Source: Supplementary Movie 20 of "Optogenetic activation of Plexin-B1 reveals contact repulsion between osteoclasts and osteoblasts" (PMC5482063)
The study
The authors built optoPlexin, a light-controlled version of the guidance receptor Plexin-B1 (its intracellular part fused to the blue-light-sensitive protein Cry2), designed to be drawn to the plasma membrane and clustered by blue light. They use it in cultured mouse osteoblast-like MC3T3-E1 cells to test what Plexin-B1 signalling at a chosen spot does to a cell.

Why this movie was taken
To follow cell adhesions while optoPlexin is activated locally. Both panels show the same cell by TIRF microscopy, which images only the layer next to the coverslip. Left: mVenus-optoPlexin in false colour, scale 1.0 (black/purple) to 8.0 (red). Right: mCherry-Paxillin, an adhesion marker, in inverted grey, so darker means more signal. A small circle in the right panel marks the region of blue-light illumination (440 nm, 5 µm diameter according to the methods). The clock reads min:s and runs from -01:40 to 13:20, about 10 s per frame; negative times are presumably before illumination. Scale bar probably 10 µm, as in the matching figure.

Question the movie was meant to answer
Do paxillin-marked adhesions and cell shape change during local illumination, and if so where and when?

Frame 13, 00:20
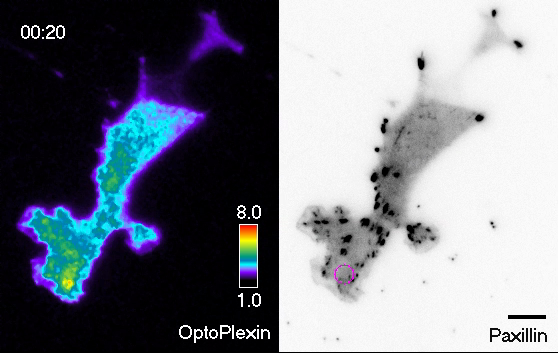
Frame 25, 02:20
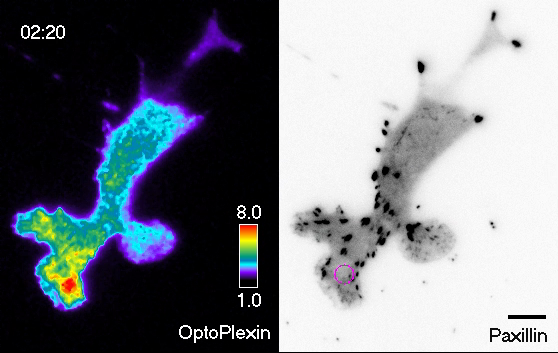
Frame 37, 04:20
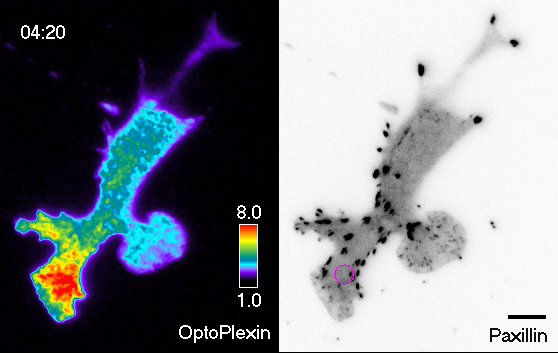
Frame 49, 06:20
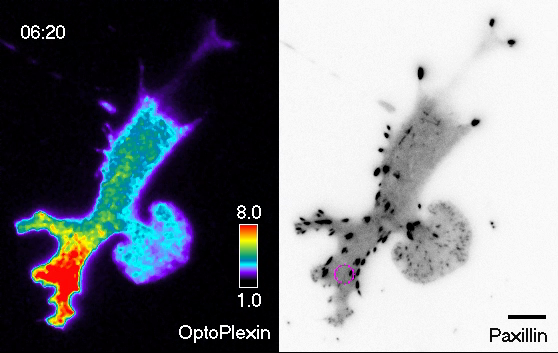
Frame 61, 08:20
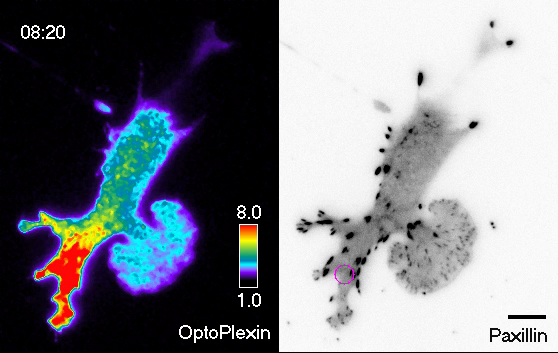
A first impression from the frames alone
Adhesion fate runs opposite to optoPlexin level: patches at the hotspot grow and persist while neck patches dissolve. Seen: dense patches flanking the circle enlarge and last to the end, where optoPlexin is at the top of its scale. The dense row on the neck and arm base, with intermediate optoPlexin, thins out and is mostly gone by about 09:50-12:20. Known: plexin GAP activity inactivates Rap, which would predict the weakest adhesions at the spot. Inference: local Rho-driven tension may outweigh Rap loss, or neck patches disappear because the fan's widening base removes the load from them.

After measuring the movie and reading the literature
Adhesions grow near light, dissolve in the neck
In the one cell filmed, adhesions near the spot where light gathers a repulsive receptor got bigger while most older ones under the cell's neck dissolved, but the growth had begun before the light and receptor level does not by itself predict which adhesions last.

The missing controls come first. Only one cell with paxillin is available, with no unlit, mutant or ROCK-inhibited counterpart, so nothing here shows that light caused either change.

The contrast itself is real. Near the spot, 7 of 9 tracked patches grew as separate objects; under the neck and arm base none of 14 grew and 10 were lost; at the fan base none of 5 kept more than 20%. Patch signal rose 2.4-fold at the flank and fell to 2% in the neck, 36% in the arm base and 56% in the upper neck. Nine analysis settings agree on flank, neck and arm base. The loss is far larger than the 18% fall in diffuse paxillin, and optoPlexin under the neck rose.

Several measurements weaken the story built on it. Of six flank patches already growing before light, five grew faster before than after. The arm base was declining before light. Neck and fan-base losses are spread over frames 20-75. Over 44 patches optoPlexin does not predict fate (rho 0.19), edge distance only weakly (-0.34), and the two with starting brightness explain about a fifth of the variation. Newborn patches at the flank do not outperform newborns elsewhere, though age- and brightness-matched established patches do: 7 of 8 dim flank patches grew against 0 of 10 in neck and fan base. The proposed unloading by the widening fan fits all five fan-base patches but only 4 of 11 neck/arm-base patches that reached half-loss.

I favour, at about even odds, ordinary adhesion turnover in a repolarising cell: maturation in the retracting arm and dismantling of older patches as the fan spreads. Ordinary ageing without light remains a serious rival. Myosin polarity in one movie and in the paper's 12 cells fits a contractile rear, but in that movie the near-spot myosin later drops, and tension was never measured in this cell. Adhesion loss at the spot, expected if Rap inactivation dominated, was not seen; Rap was not measured.

The source paper already reports the flank half, with this cell in Fig. 9c-d and ten cells in Fig. 9e and Supplementary Fig. 23b. It explains maturation through RhoA/ROCK/myosin. Neck loss is visible in Fig. 9c but I found no mention of it. Differences between retracting and protruding edges are known, and contractility-driven disassembly via microtubules is another known route. What remains is an undescribed loss of neck adhesions in one cell, worth checking in the authors' ten paxillin cells, with longer dark recordings before light.

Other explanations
1. Local optoPlexin level sets fate. Over 44 patches rho 0.19, p=0.22; without flank patches -0.26, p=0.13. In a regression it has a positive term (0.82, SE 0.37), total R2 0.22. OptoPlexin was higher at half-loss in 14 of 16 neck and fan-base patches, which is against positive protection by level and for a weak threshold at most. The headline 'opposite' contradicts the observed growth at the hotspot. 15%.

2. Age or ordinary life cycle, with no need for light. For: growth and arm-base decline precede light; newborn patches at the flank do not peak higher than newborns on the fan (p=0.15) or left arm (p=0.31) and lifetimes do not differ. Against: among patches present by frame 3, 2 of 3 flank but 0 of 25 others grew; among dim starters (I0<3700), 7 of 8 flank v 0 of 10 neck and fan base grew (p=0.0009), 1 of 8 left arm (p=0.0025). Mixed, so 28%.

3. Rap loss weakens adhesions at the spot: predicts net loss, not seen; Rap not measured. 3%.

4. Merging, bleaching, focus, threshold: 7 flank tracks grew as separate objects; nine settings agree. 4%.

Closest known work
Nearest: PMC5482063 (source; passages and figures opened). Same cell; reports the flank gain, with 10 cells. Left as new: loss of 10 of 14 tracked neck/arm-base patches and the lack of a simple relation to optoPlexin, in one cell.

PMC6686007 (passages opened): adhesions at protruding edges are smaller and more dynamic than at retracting edges. Same principle, no plexin.
PMC5477492 (passages opened): local optogenetic RhoA raises traction without changing adhesion number, morphology or vinculin intensity. Differs, since patches here change; but growth here began before light, so it is not a contradiction.
PMC5309899 (passages opened): raised contractility gave no systematic change in adhesion size; relaxation reduced adhesions. Fits release, not growth by contraction.
PMC11217342 (passages opened): microtubule targeting triggers local contractility, sliding and disassembly of adhesions; an alternative route for neck loss, untested here.
PMC5988567 (passages opened): in neural crest contact inhibition, adhesions are lost near the contact, unlike the flank here.
PMC12386929 (abstract opening only): myosin II inhibition shrinks or dissolves adhesions.

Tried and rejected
OptoPlexin level as predictor (not significant). Edge distance as full explanation (weak; 4 of 11 neck/arm-base patches). Starting brightness over all patches (rho -0.15, not significant), although among neck and fan-base patches survivors began brighter (p=0.006). Newborn-only test (no flank excess). Age- and brightness-matched tests (flank excess remains). Light-onset test on 6 flank patches growing before light (5 of 6 faster before). My first report called the neck loss fairly synchronous; the half-loss frames do not support that and it is withdrawn. It also used the spot beside the neck as a bleaching control; that spot ends 31 px inside the cell, so it is withdrawn. Beta-Pix puncta near the spot first rise (14,106 at frame 10 to 16,526 at 21) and then fall to 3,310, distal 4,350 to 28,195; not an adhesion-fate test.

